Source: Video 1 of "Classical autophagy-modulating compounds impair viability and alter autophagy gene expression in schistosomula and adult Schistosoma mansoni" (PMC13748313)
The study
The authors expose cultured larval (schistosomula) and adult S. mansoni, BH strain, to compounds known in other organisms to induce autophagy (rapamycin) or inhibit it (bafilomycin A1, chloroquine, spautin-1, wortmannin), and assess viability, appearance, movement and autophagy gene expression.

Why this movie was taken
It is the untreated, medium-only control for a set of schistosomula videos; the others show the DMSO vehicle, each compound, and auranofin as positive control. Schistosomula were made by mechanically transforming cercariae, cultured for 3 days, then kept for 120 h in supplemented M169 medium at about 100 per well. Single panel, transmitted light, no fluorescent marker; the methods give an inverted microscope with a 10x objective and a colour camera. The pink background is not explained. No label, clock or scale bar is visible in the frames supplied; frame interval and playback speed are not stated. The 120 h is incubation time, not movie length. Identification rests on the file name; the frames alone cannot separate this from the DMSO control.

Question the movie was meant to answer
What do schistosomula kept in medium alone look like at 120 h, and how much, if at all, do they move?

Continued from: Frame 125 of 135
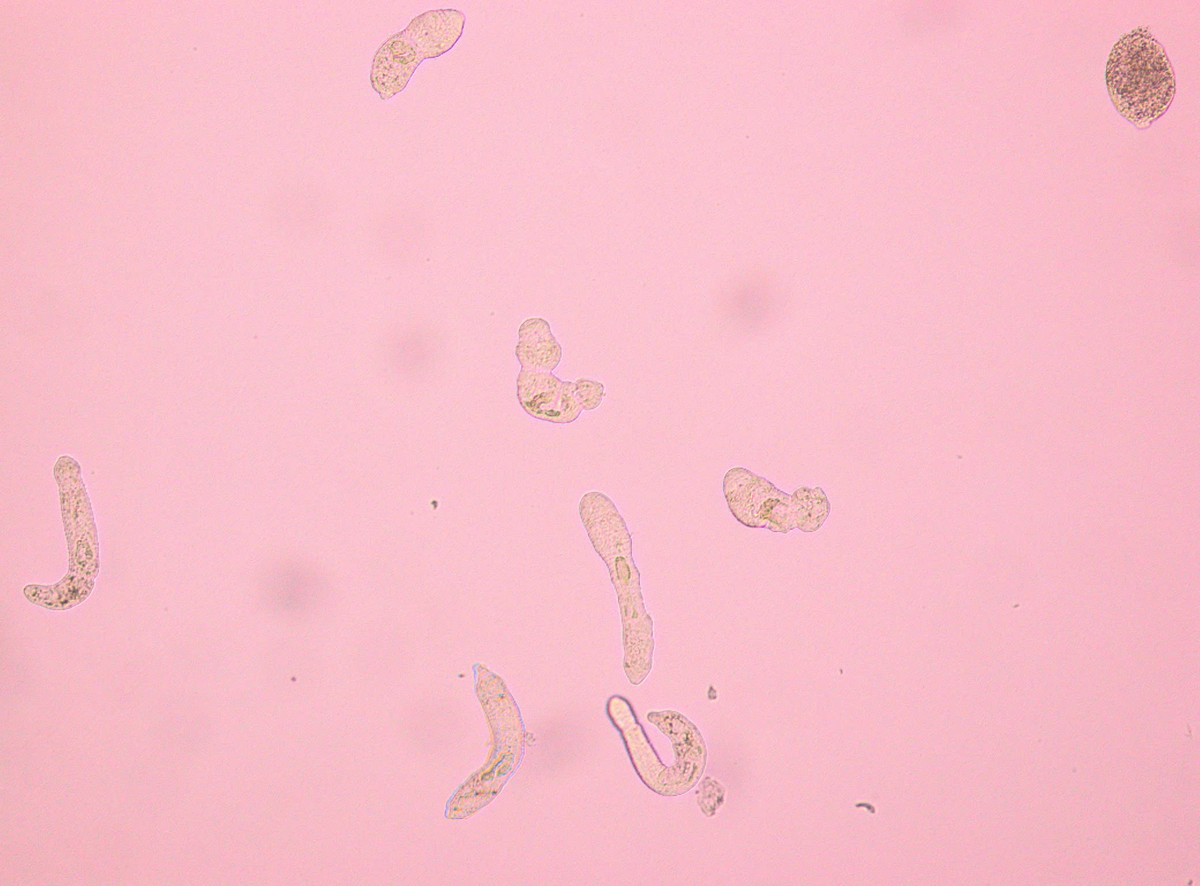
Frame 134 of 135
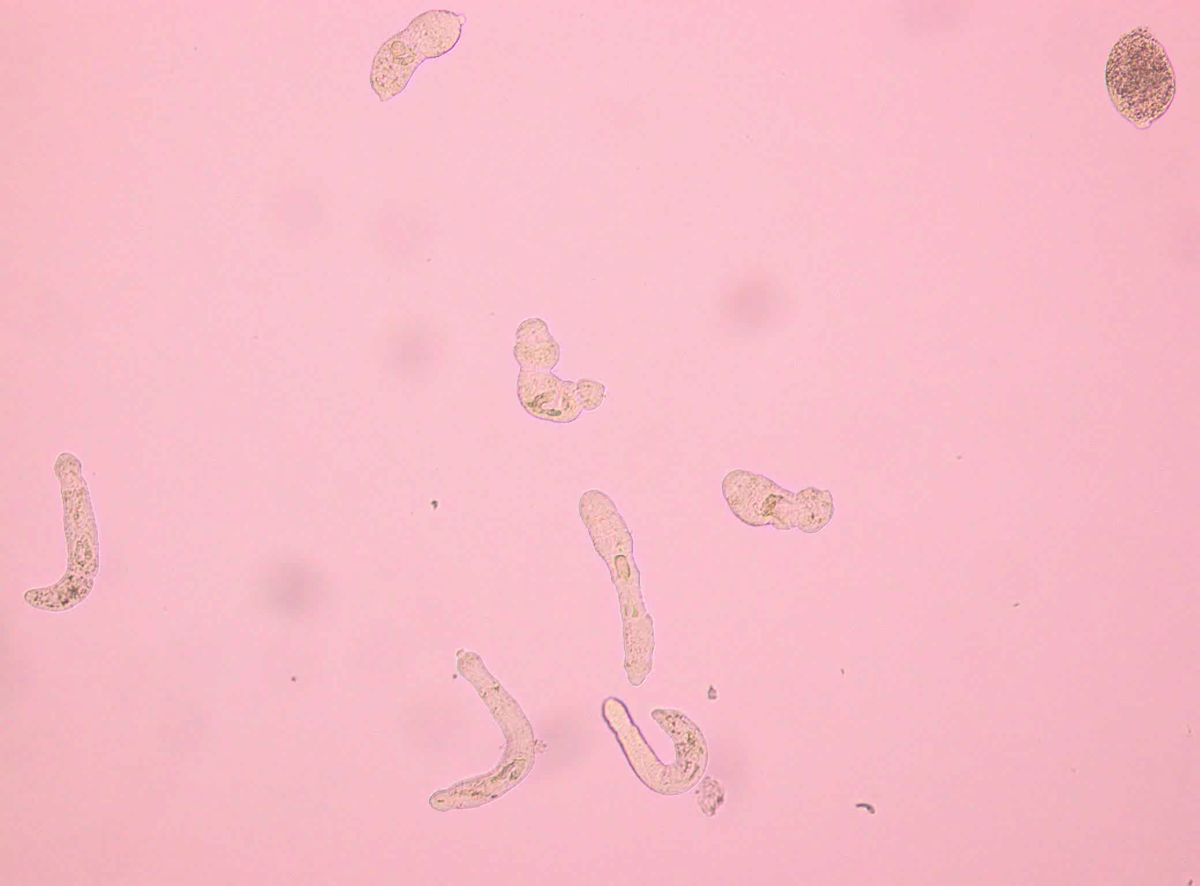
The slimmer worm completes a stretch like the stubby worm's earlier one. Both ends push outward early in the interval while the body thins, leaving it about a fifth longer, so circular muscle is probably squeezing a nearly constant volume longer. The pointed upper tip then rounds into a blunt end bearing a tiny nub, and the worm largely holds its length. Its bend also deepens, as expected if longitudinal muscle shortens along the inner side. The dark inner material becomes longer and narrower with the body, again fitting soft gut contents. Debris beside its flank shifts with it, pushed or stuck.

The kidney-shaped worm keeps unfolding and is now nearly straight, with its knob still set off by a neck. The two-lobed worm puts out a tiny nub at its upper end, while the slender worm opens its U slightly. The V-folded, stubby and far-side worms make only minor adjustments, and the opaque oval stays still.

Across the movie, seven of eight worms reshape themselves in medium alone, in intermittent bouts and without crawling away. This matches schistosomula in other cultures, whose movement is mainly repeated shortening and lengthening of the body [PMC3894222]. Comparing treatments therefore requires watching long enough to catch these bouts.

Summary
Schistosomula move by working circular and longitudinal body-wall muscle against a soft, nearly constant-volume body. From flatworm work, circular squeezing lengthens it, longitudinal pull shortens it, and one-sided pull bends it. Times are frame numbers because the interval is unknown. At frame 1, seven translucent, largely intact worms hold different postures beside one opaque oval, probably dead or dying. By frame 40 the coiled worm has slid its overlapping ends apart into a C and the far-side worm has curled into a hook. By frame 80 the stubby worm has stretched long, the slender worm has folded to a V and the C-shaped worm has drawn in to two lobes. Around frames 85–86 the slender worm crosses one arm over the other, probably lifting it off the well floor; it sweeps the arm, and by about frame 118 the arms are clear again. By frame 134 the slimmer worm has lengthened and the kidney-shaped worm has unfolded. The far-side worm's hook reopens, closes and opens again. No living worm crawls away, and the oval never moves.

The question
The movie answers this clearly for the worms in view and partly for the whole culture. At 120 h, seven of eight worms are translucent and largely intact, and all seven change shape in place by bending, stretching, curling or pinching. The slender worm moves most (frames 40, 80, 108 and 134); the stubby worm's stretch shows between frames 40 and 80, and the slimmer worm's between 108 and 134. The V-folded and kidney-shaped worms change least. Between sampled frames about a tenth of the movie apart, living worms here and in the study's DMSO video change their outlines by roughly 8–33%. The oval and the dark, granular worms in the auranofin video change by only 3–4%, about what image noise alone gives, which supports calling the oval dead. True speed and frequency cannot be given without the frame interval. Eight worms from about 100 per well cannot give a reliable survival rate, and this movie alone shows no drug effect.

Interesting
First, body length is partly a posture. The stubby worm becomes about 1.6 times longer between frames 1 and 69 while its width falls by a quarter, and it stays long. I am confident of the change; that one still image could mistake posture for growth or drug damage is my inference. Repeated length measurements of the same worms would test it.

Second, the slender worm's bend stays near one place while its arms sweep (frames 80–134). A granular clump lies beside it, but the worm pulls clear of the clump early on, only nudges it on return, and separates again without dragging it, so being stuck to it is unlikely. The bend may instead grip the floor, perhaps by the ventral sucker, or simply rest there as the ends move. Confidence is low. Side-view imaging and sucker labelling would help.

Third, the V-folded worm's upper arm shows a faint waist from about frame 62, sharp by 101 and still present at 134, while other worms' waists come and go. Sustained local circular contraction could explain this, as could an early tegument or muscle defect. Confidence is moderate that it persists, low about the cause. Longer filming, a muscle relaxant, then actin and viability staining would help.

